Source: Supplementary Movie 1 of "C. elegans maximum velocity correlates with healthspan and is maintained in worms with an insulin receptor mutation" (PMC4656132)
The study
The authors measure how fast individual C. elegans can move as they age, in wild type and in insulin-signalling mutants such as daf-2(e1370) (insulin/IGF-1 receptor), and ask how different movement assays should be read as measures of health.

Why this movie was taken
It is part of a test of movement on bacteria. odr-10 encodes an odorant receptor that earlier work linked to food detection and the choice between feeding and exploring. One daf-2(e1370) worm, raised from the egg on odr-10 RNAi bacteria, was picked on day 2 of adulthood onto a fresh NGM agar plate with OP50 bacteria and filmed immediately for 10 min. Companion movies show a daf-2 worm without odr-10 RNAi and a wild-type worm. Single greyscale view, no fluorescent marker, no printed clock or scale bar; scale not given. Playback is 10x faster than real time. When the worm left the field of view the plate was moved to follow it, so sudden shifts of the whole background are not worm movement.

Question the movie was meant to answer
How does a daf-2 worm treated with odr-10 RNAi move on food over 10 min after transfer?

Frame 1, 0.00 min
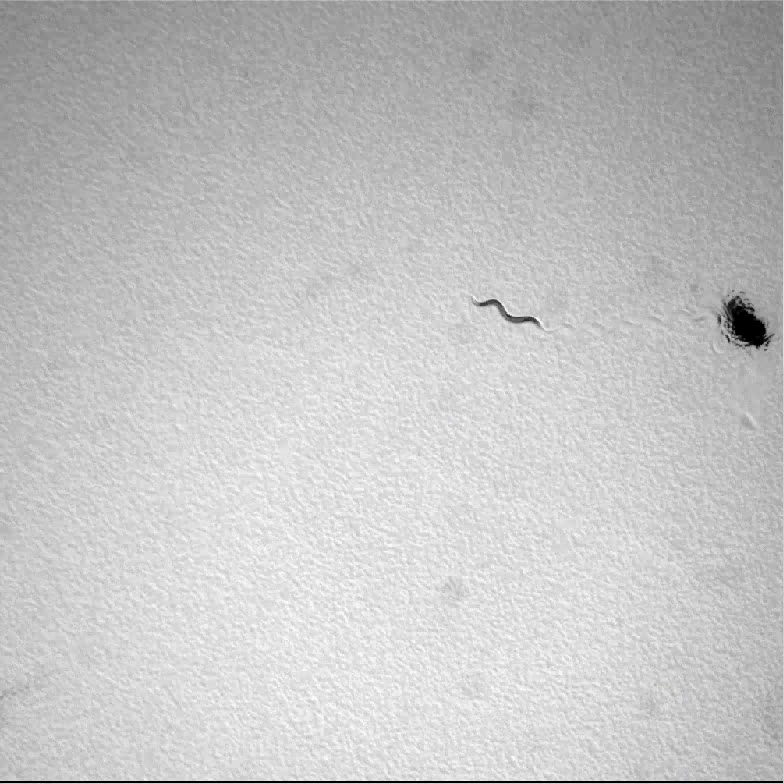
A single adult daf-2(e1370) hermaphrodite is crawling on a lawn of OP50, its food. C. elegans crawls by passing dorsoventral bends from head to tail: cholinergic motor neurons contract body-wall muscle on one side while GABAergic neurons relax the other, and the cuticle pushes against the groove it presses into the surface. On food, worms normally alternate between roaming and dwelling, a slow state with frequent reversals that favours feeding. In earlier work, reduced insulin/IGF-1 receptor signalling shifted this balance toward dwelling, so a daf-2 worm may move little on bacteria even if its muscles can do more. ODR-10, the diacetyl receptor in the AWA olfactory neurons, has been linked to the choice between feeding and exploring. Lowering it by RNAi therefore tests whether food sensing, rather than motor capacity, limits movement.

The worm already appears to be travelling forward. Its body holds about one and a half smooth, shallow waves, and a wavy track some two body lengths long runs from its tail back to a dark disturbed patch, probably where the pick set it down. The end away from the track is therefore probably the head. Handling itself can provoke such an escape run, so this early movement cannot yet be credited to odr-10 knockdown.

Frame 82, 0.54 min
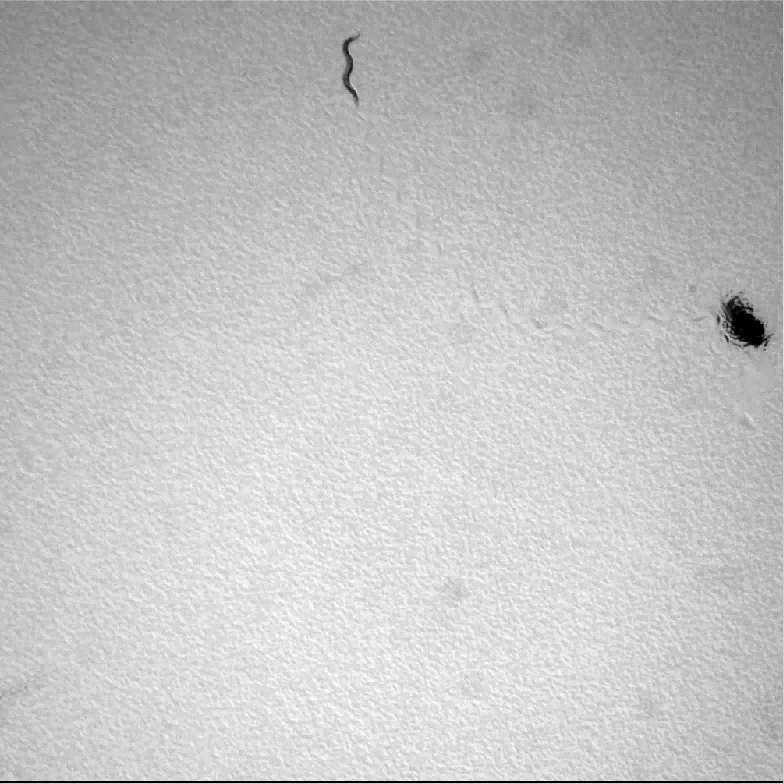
The worm drives forward across the food, covering about three and a half body lengths by 0.54 min. The end away from the old track leads throughout, confirming it as the head, and the tail lays down a fresh wavy groove. The first six seconds are a held still picture, so the lack of progress there is not a pause by the worm. Once the picture moves, the worm reaches full pace within seconds and holds about eight body lengths per minute without backing, so the muscles of this daf-2 animal can sustain a brisk crawl on bacteria.

The body keeps its smooth, shallow waves while the path curves steadily to one side, by some 70 degrees in all. This is gradual steering rather than a sharp reorientation, probably produced by head and neck muscles bending slightly more on one side in each cycle. Fast, persistent forward travel resembles roaming, but the worm may still be fleeing the pick, and half a minute cannot separate that from an effect of odr-10 knockdown.

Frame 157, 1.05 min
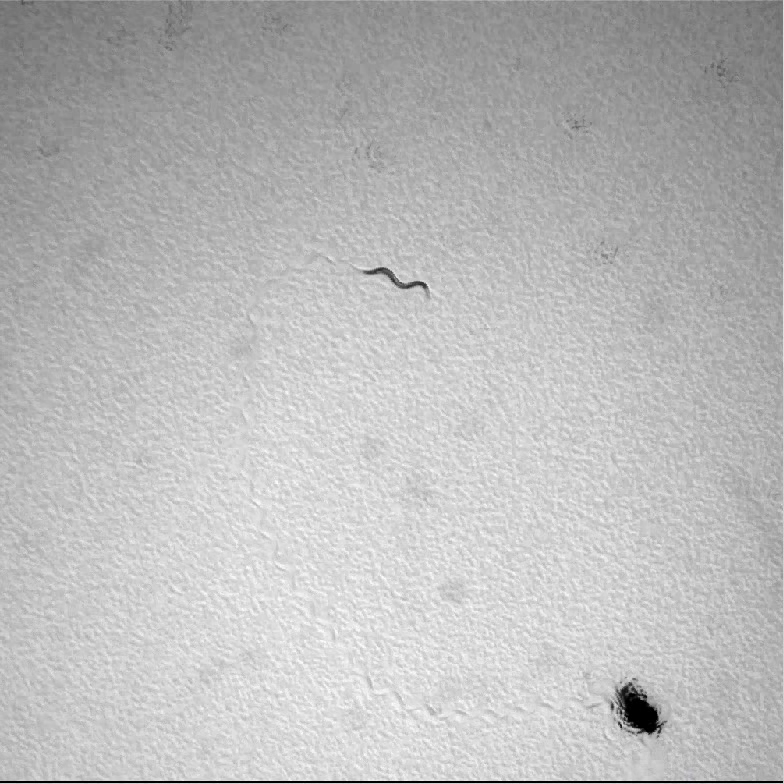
The worm stays in a forward run a full minute after transfer, with one brief hesitation and no lasting switch to dwelling. It adds about three and a half body lengths relative to the pick mark, about seven per minute on average. The pace is uneven: some eight seconds after the plate is moved, the body barely advances for two to three seconds around 0.74 min while the head keeps bending, and it creeps again just before 0.8 min. The body holds its place rather than sliding back, so this looks like a pause, not a reversal. The crawl then picks up to about eight, with peaks near nine, body lengths per minute.

Just after the hesitation, the worm turns through about 60 degrees in some five seconds, then keeps curving the same way until it points slightly back toward its starting side. No body-folding omega turn appears, so this looks like tighter steering, probably from a persistent dorsal or ventral bias in head and neck bending. The sustained waves fit roaming, although handling arousal, perhaps renewed by moving the plate, remains an alternative to odr-10 knockdown.

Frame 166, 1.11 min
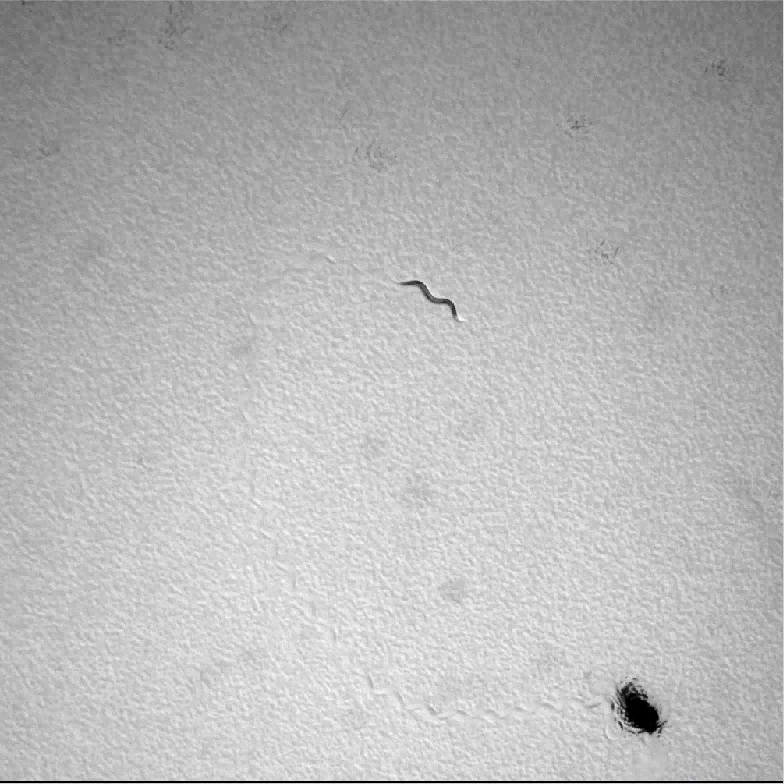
The daf-2 worm keeps up its forward crawl, gaining about half a body length relative to the pick mark in roughly 3.5 seconds. That is about eight body lengths per minute, with no stall or backing.

At this closer timing the head bends one way and then the other, and each bend stays almost fixed on the agar as the body slides through it: a bend at midbody at 1.05 min lies near the tail by 1.09 min. The body therefore slips very little, turning nearly all of each wave into travel at roughly one cycle every three seconds. In earlier work, B-type motor neurons sense bending in the body ahead and trigger the same bend behind, which probably passes these waves along.

The heading swings about another ten degrees the same way, consistent with the steering bias noted before. Coordination looks intact, but a few seconds say nothing new about odr-10 knockdown versus handling.

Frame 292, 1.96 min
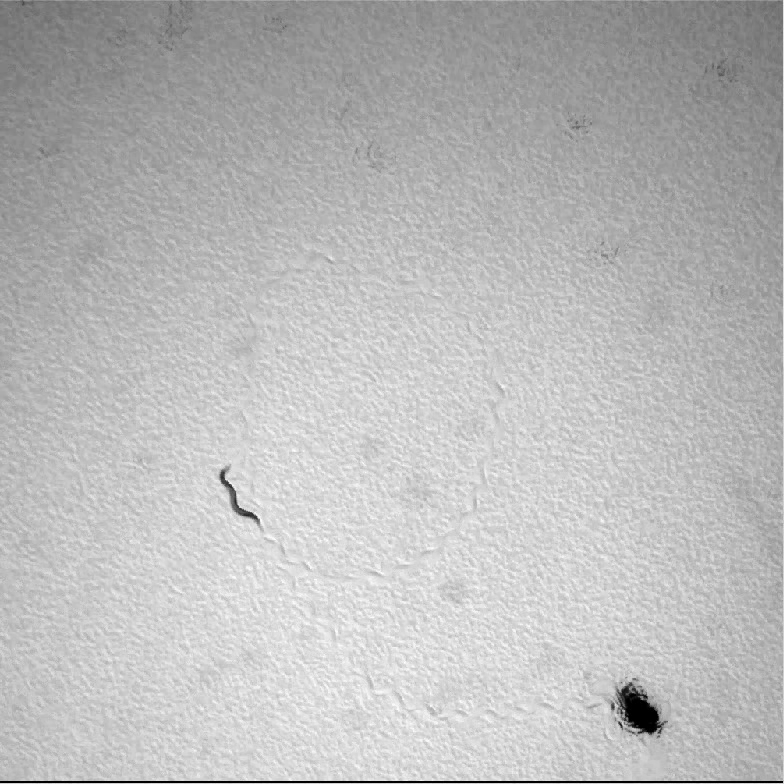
The daf-2 worm is still in one continuous forward run almost two minutes after transfer, now bending it into a wide loop on the food. It crawls about six body lengths at a steadier pace than before, about seven per minute, easing only slightly after 1.67 min. The head leads throughout, with no stall, reversal or omega turn.

Its heading swings the same way throughout, by roughly 200 degrees. If the wave cycle is still near three seconds, each cycle adds only about ten degrees, so a small, persistent dorsal or ventral bias could explain the whole loop, though odour-guided steering is not excluded. The worm crosses its own earlier track near 1.8 min without following the groove.

Speed resembles roaming, but looping limits how much new food it explores. The longer run fits odr-10 knockdown favouring movement, yet lasting handling arousal remains possible.

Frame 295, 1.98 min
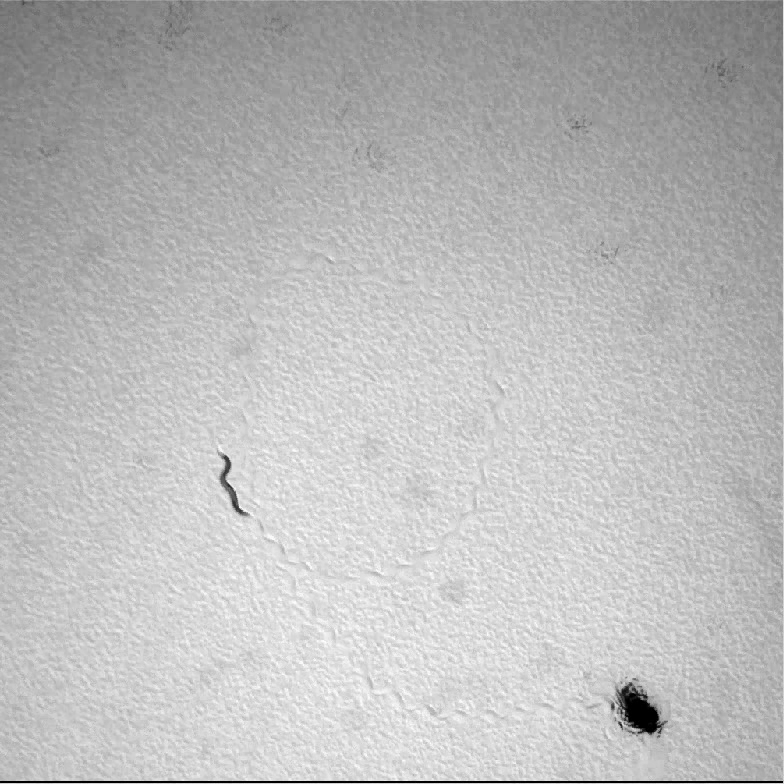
The daf-2 worm keeps crawling forward, passing through about half a wave cycle in roughly a second. The head and neck bend switches sides. The previous bend, close behind the head a moment earlier, stays almost fixed on the agar while about a fifth of the body slides through it. This continues the low-slip crawling described earlier, and probably reflects head motor neurons alternating dorsal and ventral contraction while the body circuit passes each bend back.

The tail advances with the head, so this is travel and not just a head sweep. The interval is too short for a reliable speed or any change in steering bias. The fresh groove behind the tail now more clearly crosses the older track, and the worm runs beside that track without entering it. Nothing here separates odr-10 knockdown from handling arousal.

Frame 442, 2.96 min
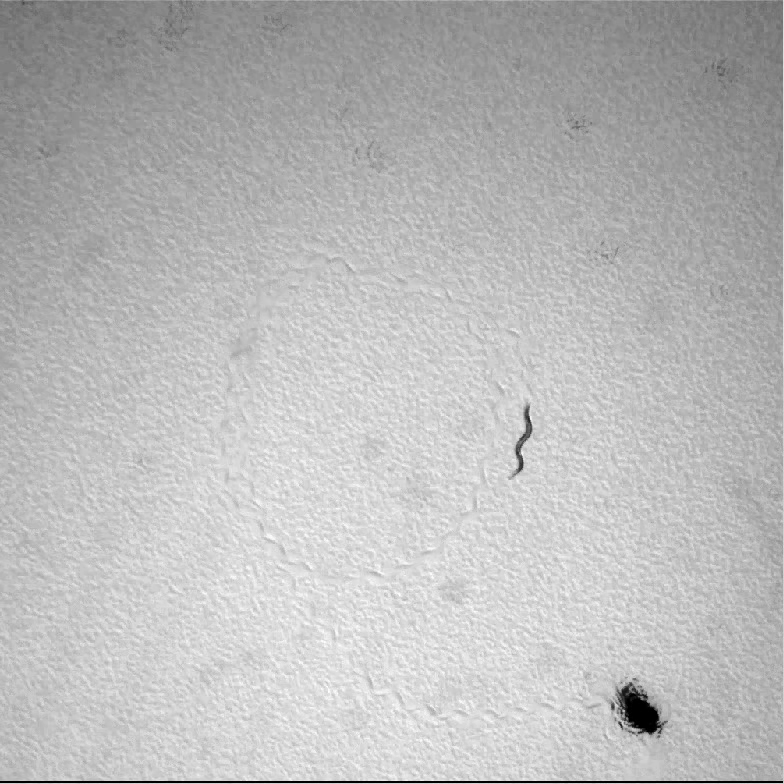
The daf-2 worm stays in its forward run for almost three minutes without settling into dwelling. It covers just under seven body lengths, at an even pace of about seven per minute. The head leads, smooth waves run along the body, and the body advances steadily from second to second, so this stretch contains no pause or reversal longer than about a second.

The same turning bias swings the heading another 200 degrees or so, carrying the worm over much of a second lap. This lap, roughly three and a half body lengths wide, runs near the first but swings outside its groove on the far side, so the worm is not simply tracing its old groove. Such repeatable curvature favours a built-in dorsal or ventral bias in head and neck bending over chance steering.

The loop now leads back toward the pick mark's side, which weakens directed flight from it. General handling arousal remains possible, but sustained roaming-like speed still fits odr-10 knockdown; the untreated daf-2 companion is the needed comparison.

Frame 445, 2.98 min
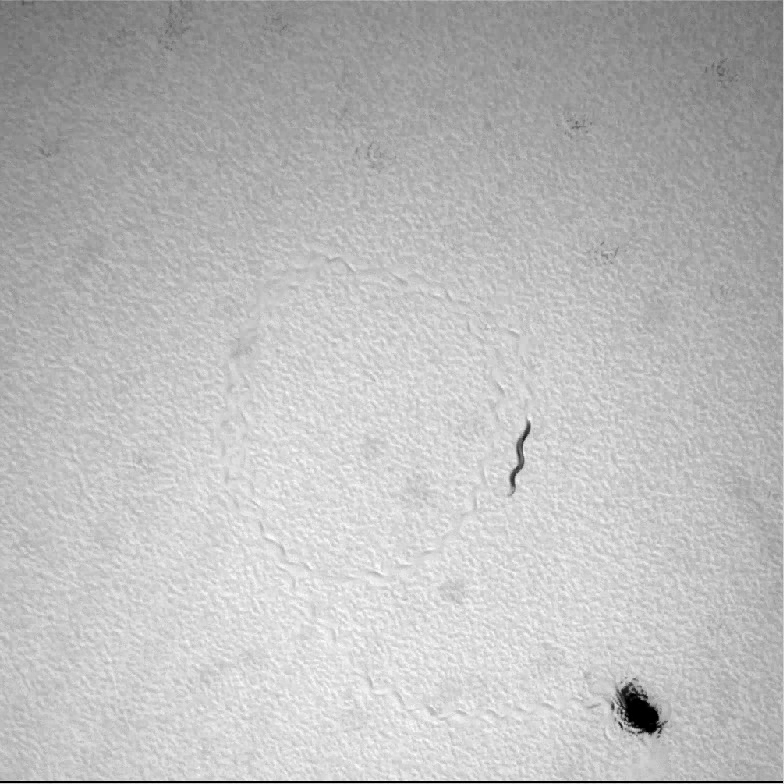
The daf-2 worm continues its forward crawl, sliding about a fifth of a body length along the outer side of its first loop in roughly a second. The head, which had been bent toward the inside of the loop, now curves back the other way, leaving that inward swing as a new bend just behind it. The midbody and neck bends stay nearly fixed on the agar while the body passes through them, and the tail advances by about as much as the head. Low-slip wave propagation is therefore still working after almost three minutes of crawling, with no sign in this sample of fading coordination.

The head still swings to both sides, so the persistent turn probably comes from unequal dorsal and ventral bends rather than a head held to one side. One half-swing cannot measure that imbalance. The interval is too short for a reliable speed, and it adds nothing on odr-10 knockdown versus handling arousal.

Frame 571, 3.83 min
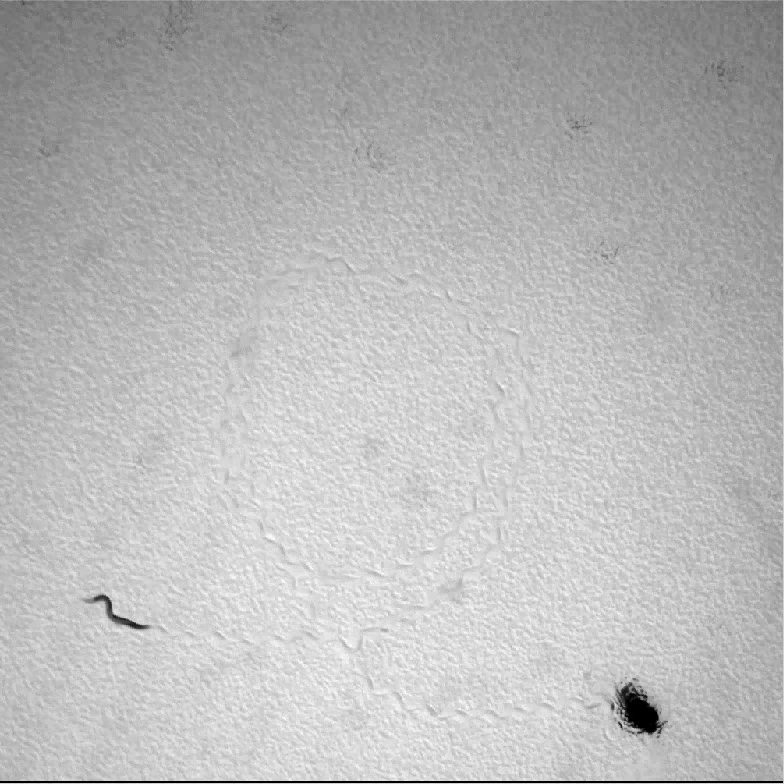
The daf-2 worm keeps running forward but leaves its loop. It covers just under six body lengths, averaging about seven per minute, with the head leading and no sustained stall or sign of dwelling.

At first the heading swings about 70 degrees the same way. Near 3.41 min, within about a tenth of a body length of its first track from the pick mark, the head bends into a deep U, then swings back out, so the body passes through a single deep kink and leaves it in the groove. The run is not interrupted and no backing occurs; net progress dips only slightly, as expected when more body travel goes into a deep bend. The worm then crawls onto fresh food along a much straighter path, still curving gently toward the usual side. The steering bias has therefore weakened rather than switched sides, so its strength is probably adjusted by head and neck circuits. Touching the old groove may have triggered the hook, but one coincidence cannot show that.

Straighter travel makes this roaming-like speed more exploratory, fitting odr-10 knockdown without proving it.

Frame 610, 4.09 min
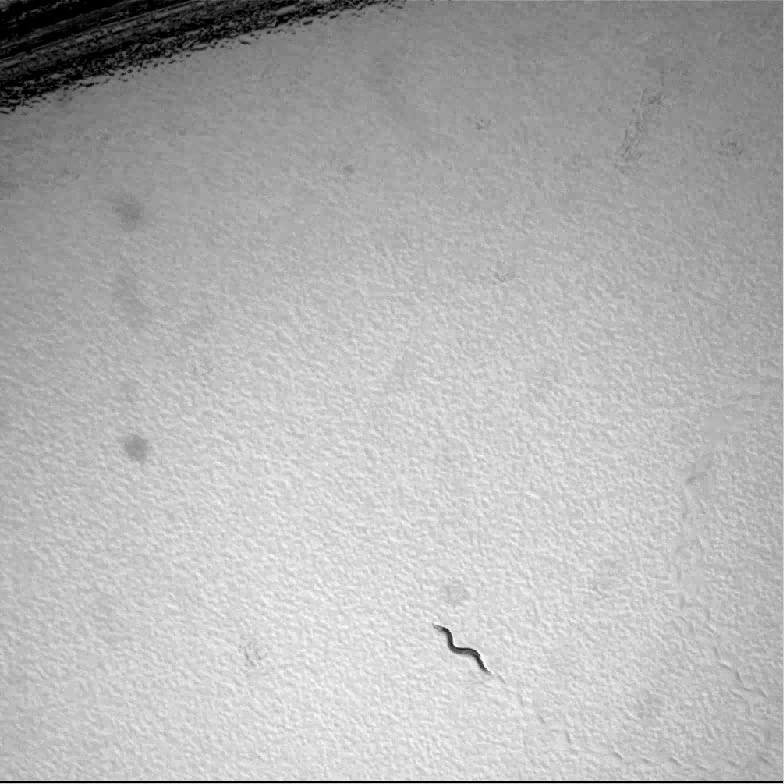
The daf-2 worm stays in its forward run past four minutes, heading onto food with no earlier track ahead of it. It gains just over one and a half body lengths, a little over six per minute. The head leads throughout, and no stall or reversal appears.

The path bends only gently, by some 15 to 30 degrees, toward the same side as the loop. The old steering bias is therefore weak here but has not reversed, which supports head and neck bending with an adjustable imbalance.

The plate is moved between 4.05 and 4.09 min. Measured against marks in the lawn, the worm advances through the move with its heading and smooth waves nearly unchanged. In other work, mechanical vibration often triggers reversals, but none is visible here, though a very brief one could be missed. The unchanged pace gives no sign that plate movement renewed its arousal, a possibility I raised earlier; slowly fading arousal from picking remains an alternative to odr-10 knockdown.

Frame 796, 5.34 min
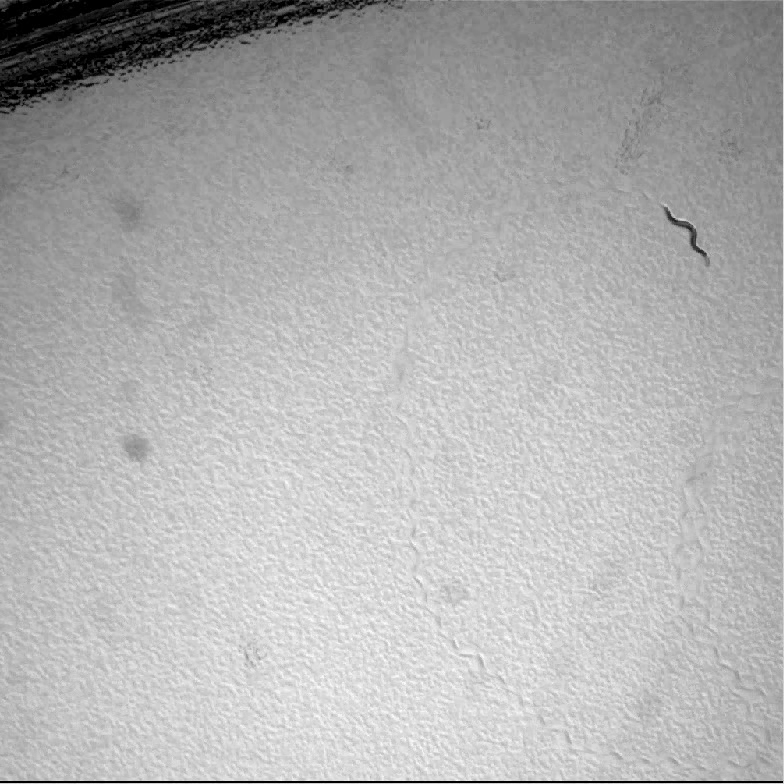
The daf-2 worm is still in its forward run beyond five minutes and again bends it into a wide arc. It covers about eight body lengths, head first and without a pause or reversal longer than about a second, so dwelling has not begun. The pace is about six and a half per minute until 5.1 min, then eases below six.

The heading swings roughly 180 to 190 degrees in the old loop's direction, gently at first and most tightly after about 5.0 min. The turning side has not changed since the first minute, only its strength, so this is probably a lasting dorsal or ventral imbalance in head and neck bending that other circuits modulate. The arc is wider than the earlier laps and crosses food without visible tracks, so the worm still reaches new ground. Steering by lawn odours or thickness is not excluded.

Fading handling arousal should slow the worm. The drift from about seven body lengths per minute in the second minute to about six and a half is small, so sustained roaming still fits better, consistent with odr-10 knockdown.

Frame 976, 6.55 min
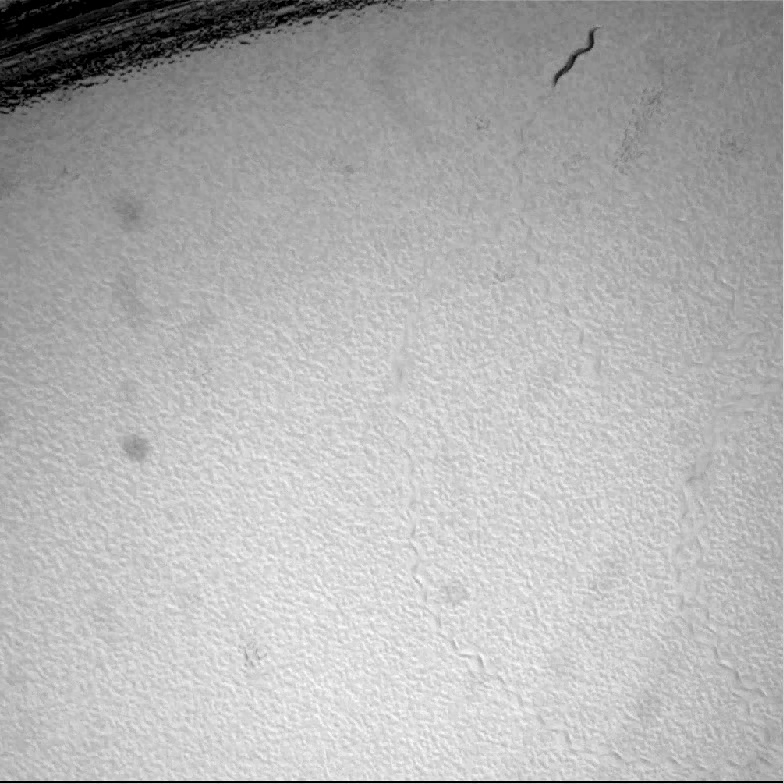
The daf-2 worm is still crawling forward after six and a half minutes, but slows, makes a tight U-shaped turn and then recovers. It falls to about three body lengths per minute near 5.4 min. The body creeps forward in small steps and does not back, so this is slowing rather than a reversal. The pace then climbs to about six, and to about seven after 6.15 min.

The heading swings about 260 degrees in the usual direction. Around 100 of these come between 5.58 and 5.68 min: the head hooks deeply to the favoured side, the front half folds into a U, and the rest of the body follows round a bend that stays nearly fixed on the agar. The head does not reach the tail and no reversal comes first, so this is exaggerated forward steering rather than the usual reversal and omega turn. The head hooks to the same side again near 5.95 min. Head and neck motor neurons probably drove single half-cycles much harder on the already favoured side. The new loop, just under three body lengths wide, is tighter than earlier laps, so less ground is explored.

Recovery without plate movement argues against steadily fading handling arousal. Sustained roaming still fits odr-10 knockdown, pending the untreated daf-2 comparison.

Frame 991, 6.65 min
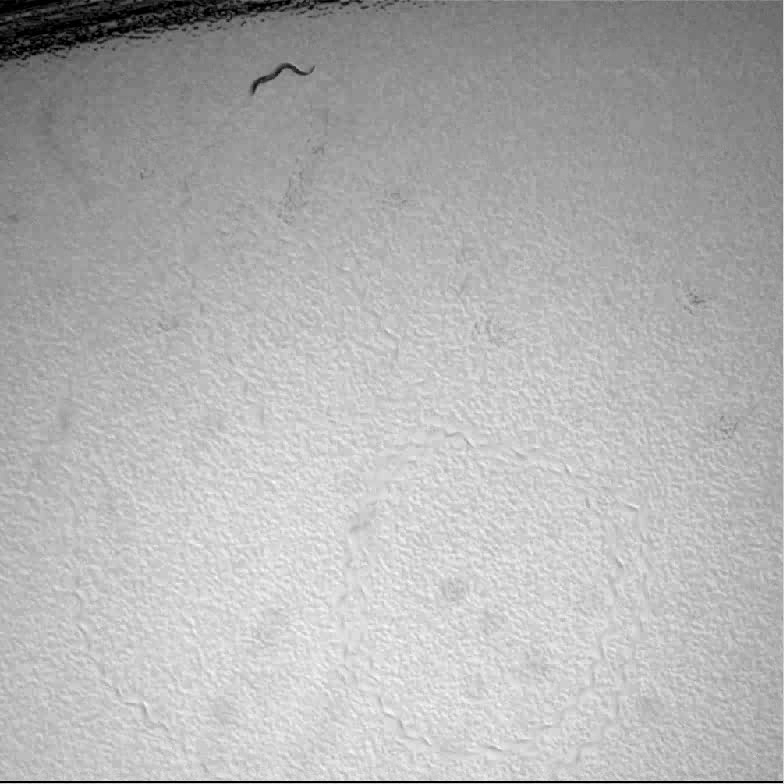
The daf-2 worm keeps crawling forward through another movement of the plate, with no reversal or pause visible. Against marks in the lawn, its head and tail each advance about six tenths of a body length in six seconds, or about six per minute, close to its earlier pace. As at 4.09 min, shifting the plate neither slowed the run much nor boosted it, so the jolt probably contributes little to the movement.

The worm also steers by some 30 degrees within about one body length: the tail follows the older heading while the head bends one way, then the other, along a new line. It now runs more nearly parallel to the dark boundary beside it, probably the plate or agar edge. The turn could reflect the usual bias in head bending or a response to something near that edge, such as thinner food. One turn cannot distinguish these, and it adds nothing on odr-10 knockdown itself.

